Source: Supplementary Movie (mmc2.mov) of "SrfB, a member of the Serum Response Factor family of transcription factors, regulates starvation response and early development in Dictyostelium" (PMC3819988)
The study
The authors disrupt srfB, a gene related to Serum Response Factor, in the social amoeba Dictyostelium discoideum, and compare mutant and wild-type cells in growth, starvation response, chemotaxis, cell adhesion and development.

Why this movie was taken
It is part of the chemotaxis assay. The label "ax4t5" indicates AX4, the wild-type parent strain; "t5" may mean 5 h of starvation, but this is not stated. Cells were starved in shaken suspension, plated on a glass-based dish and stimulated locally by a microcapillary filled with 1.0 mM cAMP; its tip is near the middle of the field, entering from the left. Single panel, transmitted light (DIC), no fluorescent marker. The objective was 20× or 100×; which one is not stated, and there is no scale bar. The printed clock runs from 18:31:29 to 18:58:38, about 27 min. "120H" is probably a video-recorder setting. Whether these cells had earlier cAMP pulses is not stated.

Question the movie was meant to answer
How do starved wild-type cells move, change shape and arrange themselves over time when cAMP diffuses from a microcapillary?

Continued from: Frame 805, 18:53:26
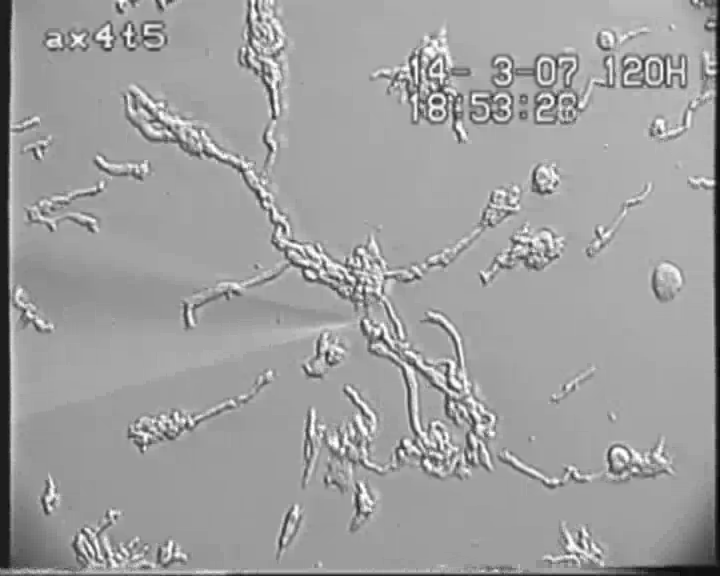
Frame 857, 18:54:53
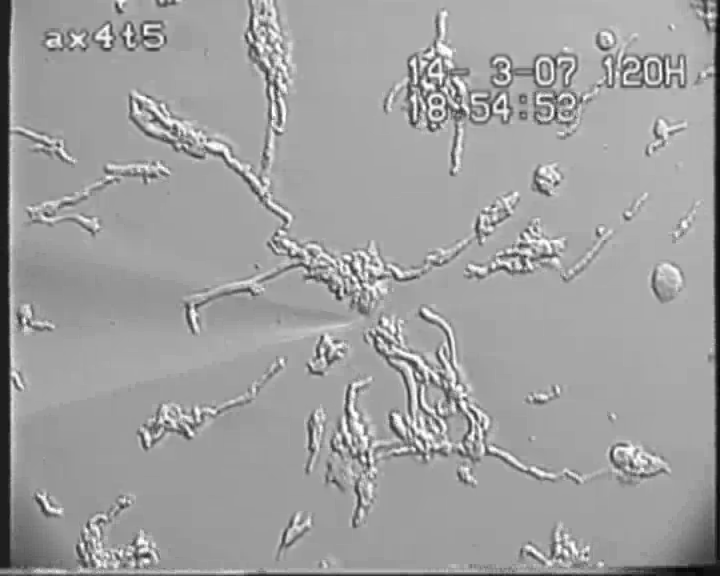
The upper and lower streams part at the source after a brief reunion. The bridge cell first shortens and the shared column's head closes against the cluster; about fifteen seconds later the head slips back, and soon afterwards the bridge cell's upper end lets go and curls up as a free process while the gap widens as the cluster draws up. Contraction within both masses probably overcame weak adhesion there. The lower stream keeps a compact head just beside the tip, so it lost its contact but not its position in the gradient.

Behind that head, the packed rear opens into parallel strands, probably as forward traction stretches cell contacts, and a short free front rises among them. The lower-right chain closes its gap and joins the column, while the group holding the rounded cell draws its spiky fronts into a smooth, compact mass.

The upper-left bundle thins to a kinked single file near the cluster, whereas the top column thickens its link to that file. To the right, a slender cell leaves its follower and meets the group ahead. The top group lengthens processes both sourceward and away, so its polarity remains divided.

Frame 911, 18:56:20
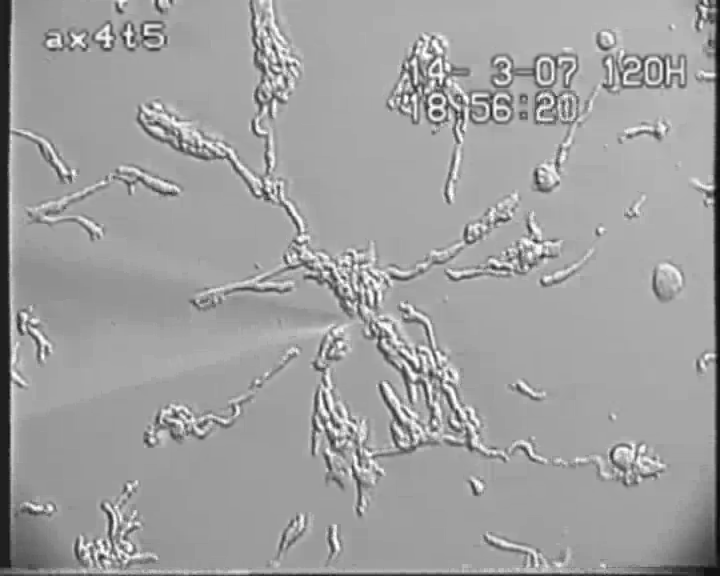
The amoebae rejoin the upper and lower streams at the source. The cluster's lower end and the lower stream's head close the gap over about a minute and meet beside the tip. Both probably crawl up the same gradient until adhesion holds them. Behind the head, strands gather into a narrower column, while the free front on its inner side lengthens tipward on its own.

To the left, the former follower now heads the group beneath the small clump by the tip; a slender cell merges alongside it, and its front touches the clump, falls back, then meets it again. The clump itself hardly moves, so the group comes to it.

The top group resolves its divided polarity, withdrawing its outward process and lengthening its sourceward one, as myosin II contraction of the losing end could do. On the right, a slender cell leaves its group and slips beneath it, while that group's front advances. The lower-right chain buckles into a loop, perhaps pushed faster than its front can move, or because that front loses its direction. The large rounded cell stays inert.

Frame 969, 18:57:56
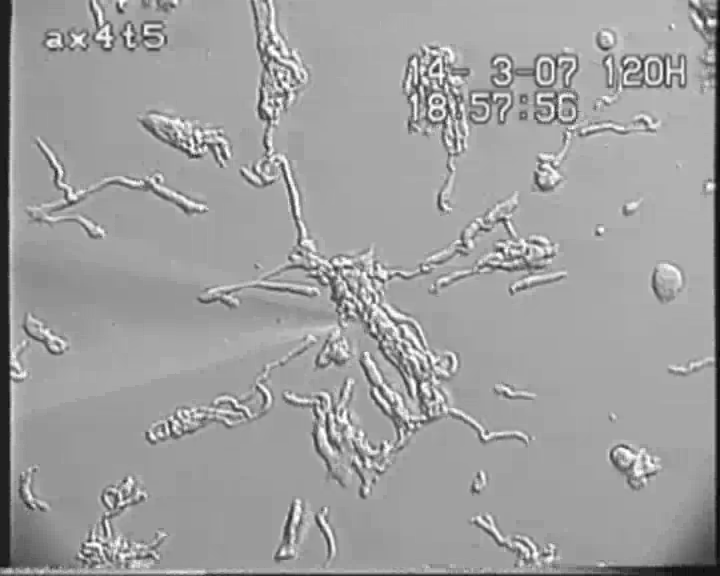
The amoebae are turning the renewed contact at the source into one continuous column. The cluster and lower stream fill in the join between them, and the outer arm, long free at its front, arches over to attach near the junction, then lies along the column's side. Chemotaxis probably brings these cells together, while adhesion and contraction close the gaps. The free front on the inner side also lengthens tipward.

Recruitment and loss still balance at the edges. The lower-right chain loses its rear group early, yet its free end stays hooked for about a minute before extending, so it needs no push from behind to stay bent. Late on, the upper-left bundle breaks from its file while the top column keeps its link, so the competing stream remains connected.

The group beneath the tip clump parts from it, then raises two fronts, one bending away from the source, so steering remains imperfect. Nearby, the lower-left file's leader nears the clump. On the right, a thin cell bridges two groups.

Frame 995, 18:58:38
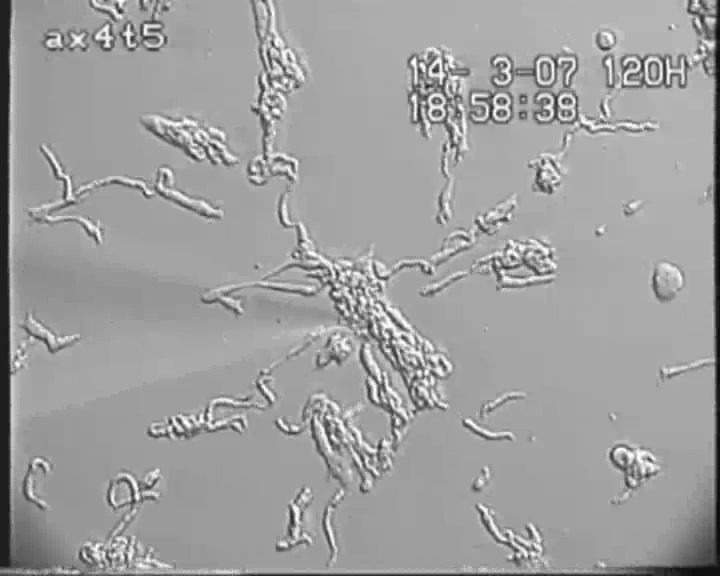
The amoebae end the recording as a compact column beside the cAMP source, still gaining cells and losing links. The column draws in the loop on its outer flank and smooths its side, as adhesion and cortical contraction would do, while the inner front advances until it nearly touches the column. The lower-left file's leader stretches thinly to the tip.

The top column now loses its link too: the slender connecting cell bows, thins at its outer end and parts late, staying with the cluster. Its anchored front and contracting rear probably overcame adhesion. The column's lower-right tail cell also lets go, so neither link was secure.

Recruitment continues: a slender cell reaches the bottom group's rear, and another settles against the right-hand group as its leader advances. The bottom group's free arms hook or fade, so steering remains imperfect, and the large rounded cell never responded. Over 27 minutes, many wild-type cells polarised and streamed to the source through contacts that were continually remade: in the measurable part of the field, the share of cell-covered area within about two rod-cell lengths of the tip rose from roughly a quarter to a half, so many cells were still on the way.

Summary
Starved AX4 amoebae sense cAMP spreading from the capillary, extend fronts up the gradient, retract their rears and adhere into streams. From other work, the receptor cAR1, G proteins and Ras drive actin at the front and myosin II contracts the rear; none of these was imaged here, nor was the gradient itself. At 18:31 most cells sit in scattered clumps and the tip is bare. By 18:34 cells on several sides are approaching it, and by 18:36 followers trail leaders in files. From 18:41 to 18:47 early arrivals stop lying end to end and pack into a compact aggregate, while clumps farther out raise sourceward fronts. By 18:52 branching streams reach the aggregate from several directions. The upper and lower streams part around 18:54, rejoin by 18:56 and form a thick column by 18:58:38. Links between files break and reform throughout, probably because traction and contraction work against reversible adhesion.

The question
Starved wild-type cells elongate, point toward the capillary, crawl to it from several sides and arrange themselves head to tail in streams that merge into an aggregate. Frames at 18:31:29, 18:41:09 and 18:52:15 show scattered clumps, then sourceward files, then connected streams; 18:58:38 shows the column beside the tip. The share of cell-covered area within about two rod-cell lengths of the tip rises from roughly a quarter to a half, so gathering is strong but unfinished. The movie answers clearly for overall behaviour, but only partly for mechanism. It cannot separate capillary cAMP from cAMP relayed by neighbours, has no control without cAMP, and gives no absolute speeds without a scale bar. Some cells misdirect arms or never respond, so the response is not uniform. The companion mutant movie, labelled srfKOt5 and later srft7, shows shorter, mostly separate cells, some of which still gather at the tip within about eight minutes; cell density, duration and possibly magnification differ, so one pair of movies cannot settle what srfB does.

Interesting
1. Cells often join a neighbouring file instead of taking their own path to the tip, as the top group did with the upper-left file. Relayed cAMP or contact guidance could compete with the capillary; in other work streaming needs the adenylyl cyclase ACA at the cell rear [PMC5445419]. Moderately sure of the behaviour, unsure of the cause. Test: image a cAMP-signalling reporter, or use cells lacking ACA, remembering that they also express less of the adhesion molecules DdCAD1 and csA [PMC3316131].

2. Streams break and rejoin within minutes, and fronts that separate can re-adhere. Adhesion may be tuned to let cells slip and rearrange. Sure of the breaks, though cells lifting off the glass blur some contacts. Test: compare mutants in DdCAD1 and csA, the adhesion molecules active this early (TgrC1/LagC comes later [PMC3316131]), and image them with myosin II.

3. Rounded cells stay inert: the large isolated one never moves, and a smaller one is merely shifted by neighbours that extend fronts past it (18:47:28). They may be developmentally delayed, multinucleate or dead. Sure they did not respond; their identity is a guess. Test: combine viability and nuclear stains with a cAR1 reporter, and see whether longer starvation recruits them.

